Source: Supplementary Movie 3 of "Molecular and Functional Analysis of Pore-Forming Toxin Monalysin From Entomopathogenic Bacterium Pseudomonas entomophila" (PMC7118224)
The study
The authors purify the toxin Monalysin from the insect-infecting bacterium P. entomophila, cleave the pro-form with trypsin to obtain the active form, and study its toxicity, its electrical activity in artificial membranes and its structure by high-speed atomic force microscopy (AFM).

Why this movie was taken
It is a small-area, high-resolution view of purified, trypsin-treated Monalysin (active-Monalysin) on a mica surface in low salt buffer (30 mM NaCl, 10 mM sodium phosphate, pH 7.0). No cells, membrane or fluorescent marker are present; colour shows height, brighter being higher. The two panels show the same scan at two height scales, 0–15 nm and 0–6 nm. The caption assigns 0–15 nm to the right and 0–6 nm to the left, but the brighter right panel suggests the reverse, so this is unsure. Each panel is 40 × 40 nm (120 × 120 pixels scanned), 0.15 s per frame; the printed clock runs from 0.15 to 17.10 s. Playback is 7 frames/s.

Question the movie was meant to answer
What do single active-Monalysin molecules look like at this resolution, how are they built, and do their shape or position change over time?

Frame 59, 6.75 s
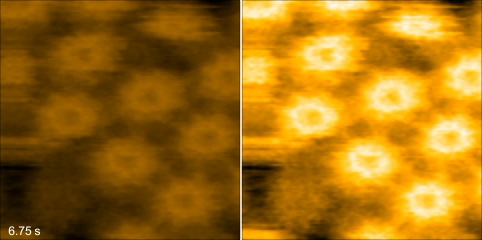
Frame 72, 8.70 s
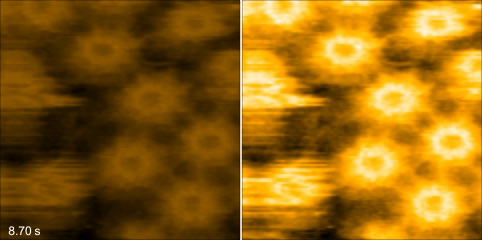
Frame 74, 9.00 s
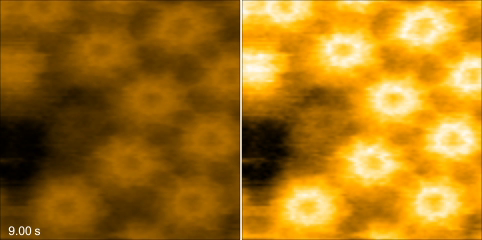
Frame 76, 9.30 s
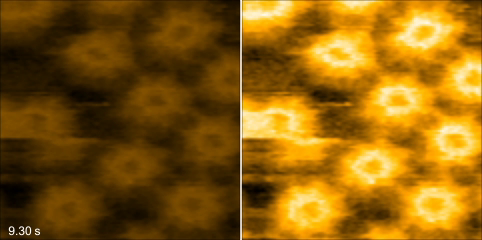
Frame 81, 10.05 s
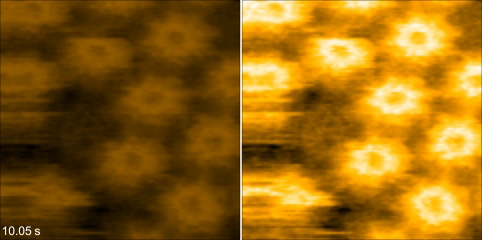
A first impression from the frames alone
A ring-wide, low disc occupies the same resting place before a ring lands there and after it leaves. Seen: from 6.75 to about 7.80 s, a flat, grainy disc about as wide as a ring lies beside a much deeper floor. A complete ring sits at about that place by 9.00 s. When that ring hops away, a similar disc shows there again (14.55, 15.15 and 15.30 s). My notes put it near 2 nm high, against rims near 5 nm. The landed ring does not look about 2 nm taller than its neighbours, so the disc is probably not a solid pedestal under it. Inference: the disc could be unassembled or partly assembled toxin that is displaced and refills the site, a soft layer that the ring presses through, or protein too mobile to resolve. A freely moving ring should give spikes or streaks, not a steady plateau, so a low-lying protein state deserves a test. Feedback error remains possible.

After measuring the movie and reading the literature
Low "disc" is probably a double-tip ghost
The faint ring-sized disc seen where no toxin ring sits is most likely a false copy of a neighbouring ring, made by a second blunt point on the microscope tip, rather than a hidden layer of protein.

What could not be tested comes first: without trace and retrace, a rotated scan or a second tip, the cause of this disc is inferred. The strictest available test was mixed.

Active Monalysin forms rings about 5 nm high on mica, and a few at the left of this movie hop. The first reader saw a low, ring-wide disc in a vacated place and wondered whether it was unassembled protein.

The disc is there. In 10 of 10 frames 59-68 the lower vacancy holds a 2.0 nm plateau beside a 0.5 nm floor, and it returns in all 7 later frames measured. It is smoother than the deep floor, so it is not a ring moving too fast to image. A ring that rests there has a crest of 4.41 nm, against 4.66-4.86 nm elsewhere, so no rigid pedestal lifts it.

A similar plateau fills the upper vacancy. At the left edge another appears in 4 of 4 frames with a hopping ring at the matching displacement, 2.45 nm on average, against 1.37 nm in 33 frames without.

Allowing for ring shoulders, low floor best copied what lay about 68 px right and 32-40 px up in 3 of 3 spans of frames, weakly in the earliest, with nothing pooled at the mirror displacement. The per-frame slope was positive in 96 of 103 frames. A second, blunter tip contact recessed about 3 nm would do this, and would add nothing beneath a ring that lands. Double tips are among the most frequent AFM artefacts (PMC9813222).

Several results count against it or weaken it. The displacement nearly equals a lattice spacing. With sources limited to the hopping area, the same displacement came out best in frames 104-122 and pooled, but not in 59-102. On held-out frames the copy model beat a static map in 11 of 15, and the gain in error was not significant (0.054 nm, interval -0.010 to 0.096). Control vectors also gave positive slopes in some spans, so a broad tip flank may contribute.

I put the ghost at about 75%, a static layer at 10%, and the first reader's soft or refilling toxin at 6%. Movies 2, 6 and 7 show no clear repeat, though the copy test was not run on them. The passages read, Figures 4, 5 and 7 and the supplement text do not mention the disc; supplement images could not be opened. This is a probable artefact of low interest: low heights between these rings should not be read as protein without a second tip.

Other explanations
1. Stable adsorbed layer or pedestal, about 10%. For: smooth, reproducible; held-out advantage of the ghost over it is not significant. Against: landed ring not raised; left-edge plateau present in 4 of 4 frames with a ring at the predicted source and lower without; pooled joint weight 0.12 against 0.63.
2. Soft layer or partly assembled toxin that refills the site (first reader), about 6%. For: allows no uplift. Against: does not predict dependence on rings at one displacement. No test here identifies its material.
3. Broad tip flank, parachuting, feedback or line flattening, about 7%. For: positive slopes also at control vectors in some spans, and the proximity-only model wins 5 of 15 held-out frames. Against: distance to the ring was in the fit; the source lies 5-7 nm off the scan line; deep patches also occur away from the left edge.
4. Ring moving too fast to resolve, about 2%. Against: fine noise 0.07 nm; visible hops streak.

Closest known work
Nearest, PMC9813222 (passages opened): calls the double-tip effect one of the most frequent AFM artefacts and removes doubled molecules by blind tip reconstruction. Same: displaced copy from a two-point tip. Differs: a simulated myosin V test there; here an inferred point about 3 nm recessed, so copies show only over low floor. Nothing biological is left as new.
PMC6255864 (passages opened): proteins too fast to image give streaks, unlike this plateau.
PMC4882144 and PMC3182943: search listings only, not opened.

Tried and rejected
- Max-drop (blind-tip) map: only a shallow local dip at the ghost displacement.
- Raw correlation by displacement: lower-left lobe mixed with ring shoulders, not the top peak.
- Pixel-demeaned temporal correlation: dominated by the ring shoulder at (-32,20); 0.25 at the ghost displacement. A check gave no output.
- Disc centre against ring B: stays 70-71 px away in three spans, but all rings shift together, so not discriminating.
- Hopping-source-only fit: supports in 104-122 and pooled, fails in 59-102, not estimable in 18-57.
- Histograms have a false spike at 3.1 nm from the palette knot.
- Supplement page image not available.

